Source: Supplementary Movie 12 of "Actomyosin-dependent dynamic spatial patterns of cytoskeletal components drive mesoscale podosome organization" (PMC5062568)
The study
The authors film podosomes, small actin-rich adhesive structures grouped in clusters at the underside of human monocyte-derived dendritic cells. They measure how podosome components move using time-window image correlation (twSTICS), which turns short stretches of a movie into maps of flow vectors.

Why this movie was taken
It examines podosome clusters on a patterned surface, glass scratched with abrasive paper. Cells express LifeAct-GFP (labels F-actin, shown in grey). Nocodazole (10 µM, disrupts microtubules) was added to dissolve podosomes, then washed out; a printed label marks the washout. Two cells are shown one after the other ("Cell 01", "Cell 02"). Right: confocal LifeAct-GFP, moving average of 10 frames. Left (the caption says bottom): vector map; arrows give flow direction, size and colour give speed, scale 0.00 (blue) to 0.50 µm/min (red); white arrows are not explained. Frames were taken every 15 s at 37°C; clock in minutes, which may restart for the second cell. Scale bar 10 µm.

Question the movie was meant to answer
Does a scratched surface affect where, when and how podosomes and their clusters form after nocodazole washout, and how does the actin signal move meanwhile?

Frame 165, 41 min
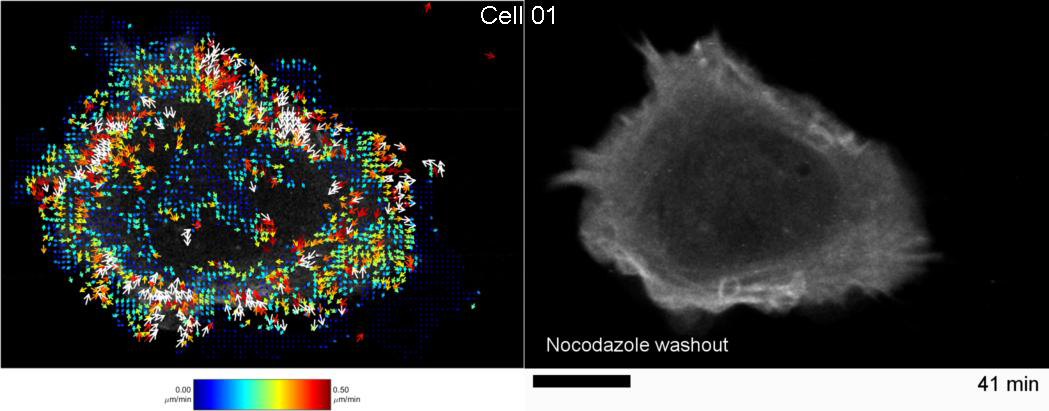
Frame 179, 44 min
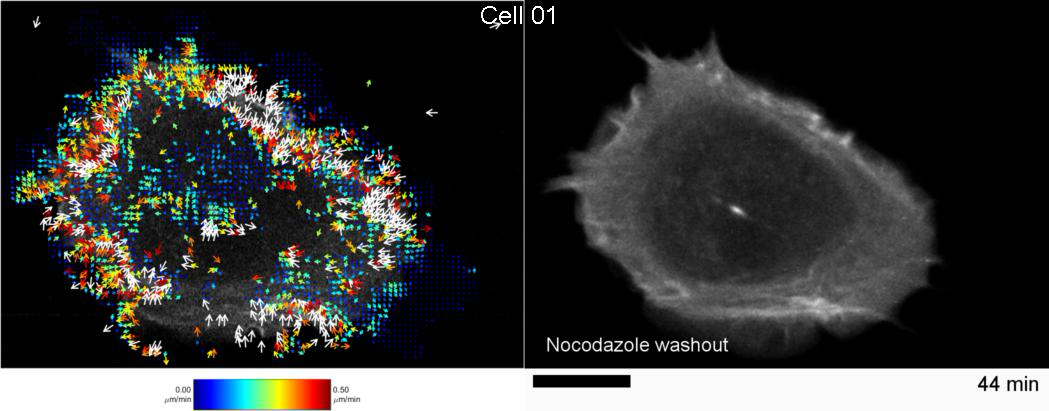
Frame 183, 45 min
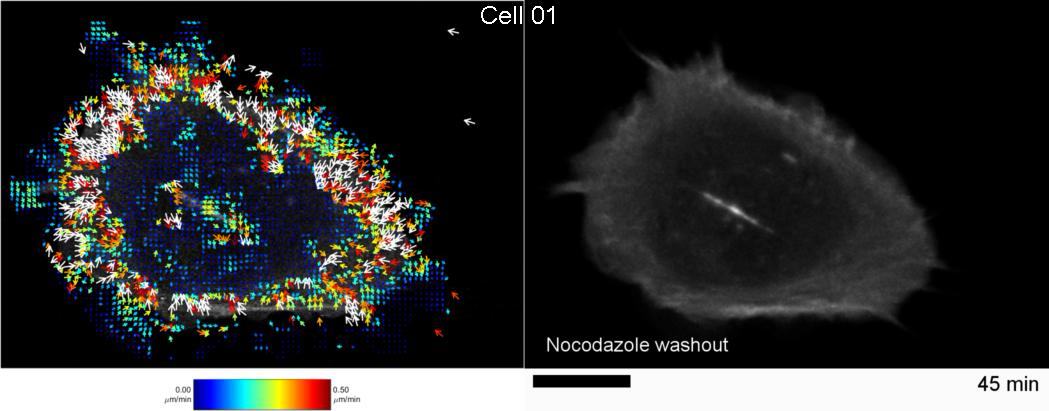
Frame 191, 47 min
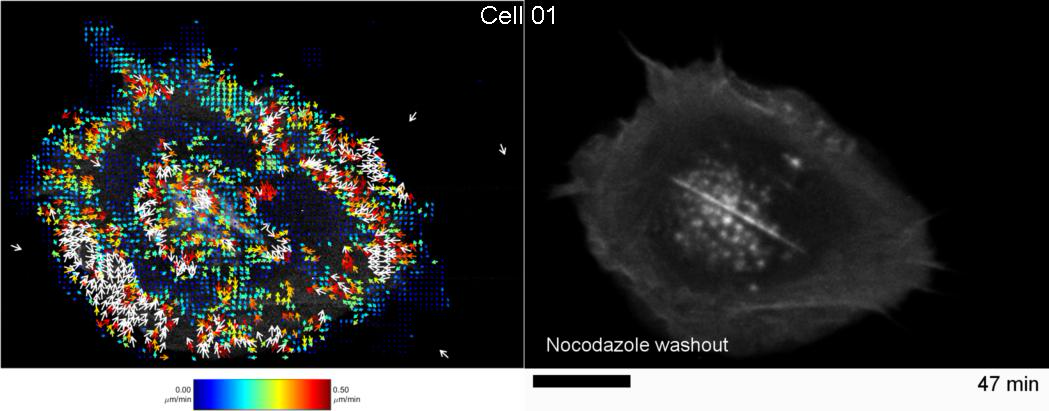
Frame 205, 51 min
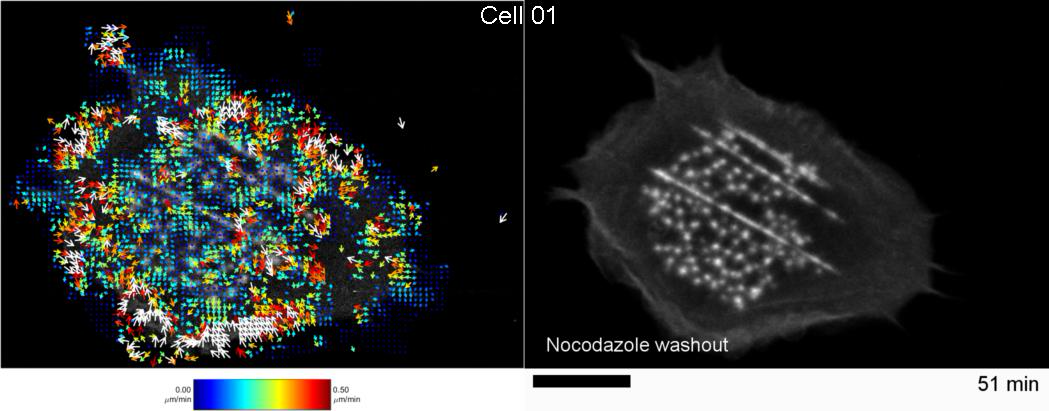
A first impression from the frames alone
Row grows from one focus in both directions, then seeds a free cluster around it. Seen: an elongated focus of about 2 µm at 44 min becomes a line of about 15 µm by 47 min. Free cores then appear below it and next on both sides, reaching roughly 100 by 51 min. A ring of fast vectors moves outward with the cluster border while the interior slows. The lengthening exceeds the 0.5 µm/min flow scale. Inference: core assembly may spread as a self-propagating front, quickly along the scratch and then across flat glass, rather than by transport. Cell 02 does not clearly show this order, because its row survived.

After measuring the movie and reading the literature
Podosomes regrow outward from one scratch spot
In one of two filmed cells, after the drug is washed out, actin-rich adhesion dots return at one spot on a scratch, fill the scratch in both directions and then appear farther and farther out on flat glass, mostly because new dots form in place rather than moving outward; the paper already shows much of this.

After nocodazole washout, Cell 01 has lost its podosomes. A focus lights up on a scratch, becomes a long row within about three minutes, and free cores then fill the glass around it. The pixels confirm this, for one event. The row grows from about 2 µm at frame 178 to 16 µm at frame 191. Timed against its own plateau, each position lights up in sequence on both arms, at about 1.6-1.9 µm/min; a lower threshold loses the order on the right arm, where a faint line was already present. A join between analysis series at frames 182-183 exaggerates the jump, but the order continues well beyond it.

What cannot be shown comes first: the cause. No data here separate cores triggering their neighbours from cores reading a spreading permissive state. Overall, new cores are no closer to older ones than chance; only the early half is. New foci arise ahead of the border, and earlier foci died without spreading.

What is seen is ordering. For 87 free cores in Cell 01, appearance time rises with distance from the focus (rho 0.76, shuffle limit 0.17). A wider, unselected test failed (rho 0.09), probably through lamella speckle. In Cell 02, 58 free cores give rho 0.76 around their own early spot, at about 2 µm/min, and the surviving row lengthens at both ends. The full sequence thus occurs in 1 of 2 scratch cells, outward ordering in both. The flat-glass cell is weaker (rho 0.41). A simulation shows that averaging does not create the order.

Core transport is not the main route. Radial velocity is about zero in Cell 01, and an imposed expansion was detected. Cell 02 cores do drift outward, at most 0.07 µm/min, about 3% of the spread.

Nor is spread clearly faster along the scratch: 2.7 against 2.5 µm/min, with a round front fitting as well as an elliptical one, though one fit leans to anisotropy. In Cell 01 the scratch gives a head start.

The source paper holds the core of this. Fig. 5f shows the same cell, and Fig. 5g is a kymograph of this row opening both ways. The text calls scratches nucleation sites and describes radial spread on flat glass (Fig. 4). Speeds, row lead and the transport test are the remaining additions. Related theory covers radial height waves (PMC10202956) and ridge-guided actin rings (PMC7140849). The finding is real but largely published.

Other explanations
1. A permissive state spreading from the cell centre (microtubule recovery, falling contractility or changed membrane contact). For: foci ahead of the border; scattered early foci on flat glass; nearest-older distance equal to shuffle overall; Cell 02 ordering follows distance from its own early spot (rho 0.76) more than distance from the row (0.37). Against: nothing decisive; no microtubule or myosin channel. About 0.5, untested.
2. Outward transport of cores. Against: about zero in Cell 01 with a working control; for: a small real drift in Cell 02, 0.06-0.07 µm/min, far below 2 µm/min. As the main cause about 0.05. Flow of actin subunits is not excluded.
3. Splice, gain or averaging artefact. The splice exaggerates the jump at frames 182-183, but ordering continues about 20 frames beyond it. About 0.03.
4. A dim pre-existing line brightening everywhere. A faint line exists on the right arm and the quarter-threshold fit fails there; half-plateau times are still sequential on both arms. About 0.07.
5. The focus is only the best nucleation site, not a cause. Not separable from 1; foci that died without spreading show that a focus alone is not enough.

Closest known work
PMC5062568 (opened): nearest; same cell. Row growth in both directions is plotted, nucleation at scratches and radial spread on flat glass are stated. Left as new: speeds, row lead, equality of speed along and across, and the transport test.
PMC10202956 (opened, passages): chemo-mechanical diffusion model with radial waves from the cluster centre; treats heights of podosomes in a cluster, not their birth; topographical cues are future work.
PMC7140849 (opened, passages): theory of curvature-sensitive actin; an expanding ring moves faster along the sides of a ridge, and it cites observations that podosomes form preferentially along grooves. No podosome birth data; our near-equal speeds do not clearly show its faster guidance.
PMC12864879 (not opened): membrane curvature initiates Cdc42-FBP17-N-WASP clustering; a possible basis for the scratch effect.
PMC5765046 (not opened): podosome rosettes by de novo assembly or fission; a different structure.

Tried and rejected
Raw birth frames from spot tracks out to 13 µm gave no ordering (rho 0.09, p 0.27, n=156); the map includes dim speckle at 10-13 µm, largely lamella. Restricting to cores within 9 µm present at frames 200-204 gave rho 0.76. That choice was made after seeing the first result; Cell 02 supports it, but its centre was taken from its own three earliest cores, which favours ordering and is not reflected in its shuffle limit. The same holds for the flat-glass cell; with the centre freely chosen its rho is 0.56 against a shuffled maximum of 0.33.
Nearest-older-core test: no difference from shuffle over the full set in either cell tested (1.38 against 1.39; flat glass 1.50 against 1.54, and its early half 1.81 is just inside 1.81-2.48).
Quarter-plateau timing failed on the right arm. Fixed-threshold row length fails after frame 191.
Vector ring measured by colour only; it merges with the lamella and shares the 10-frame window.

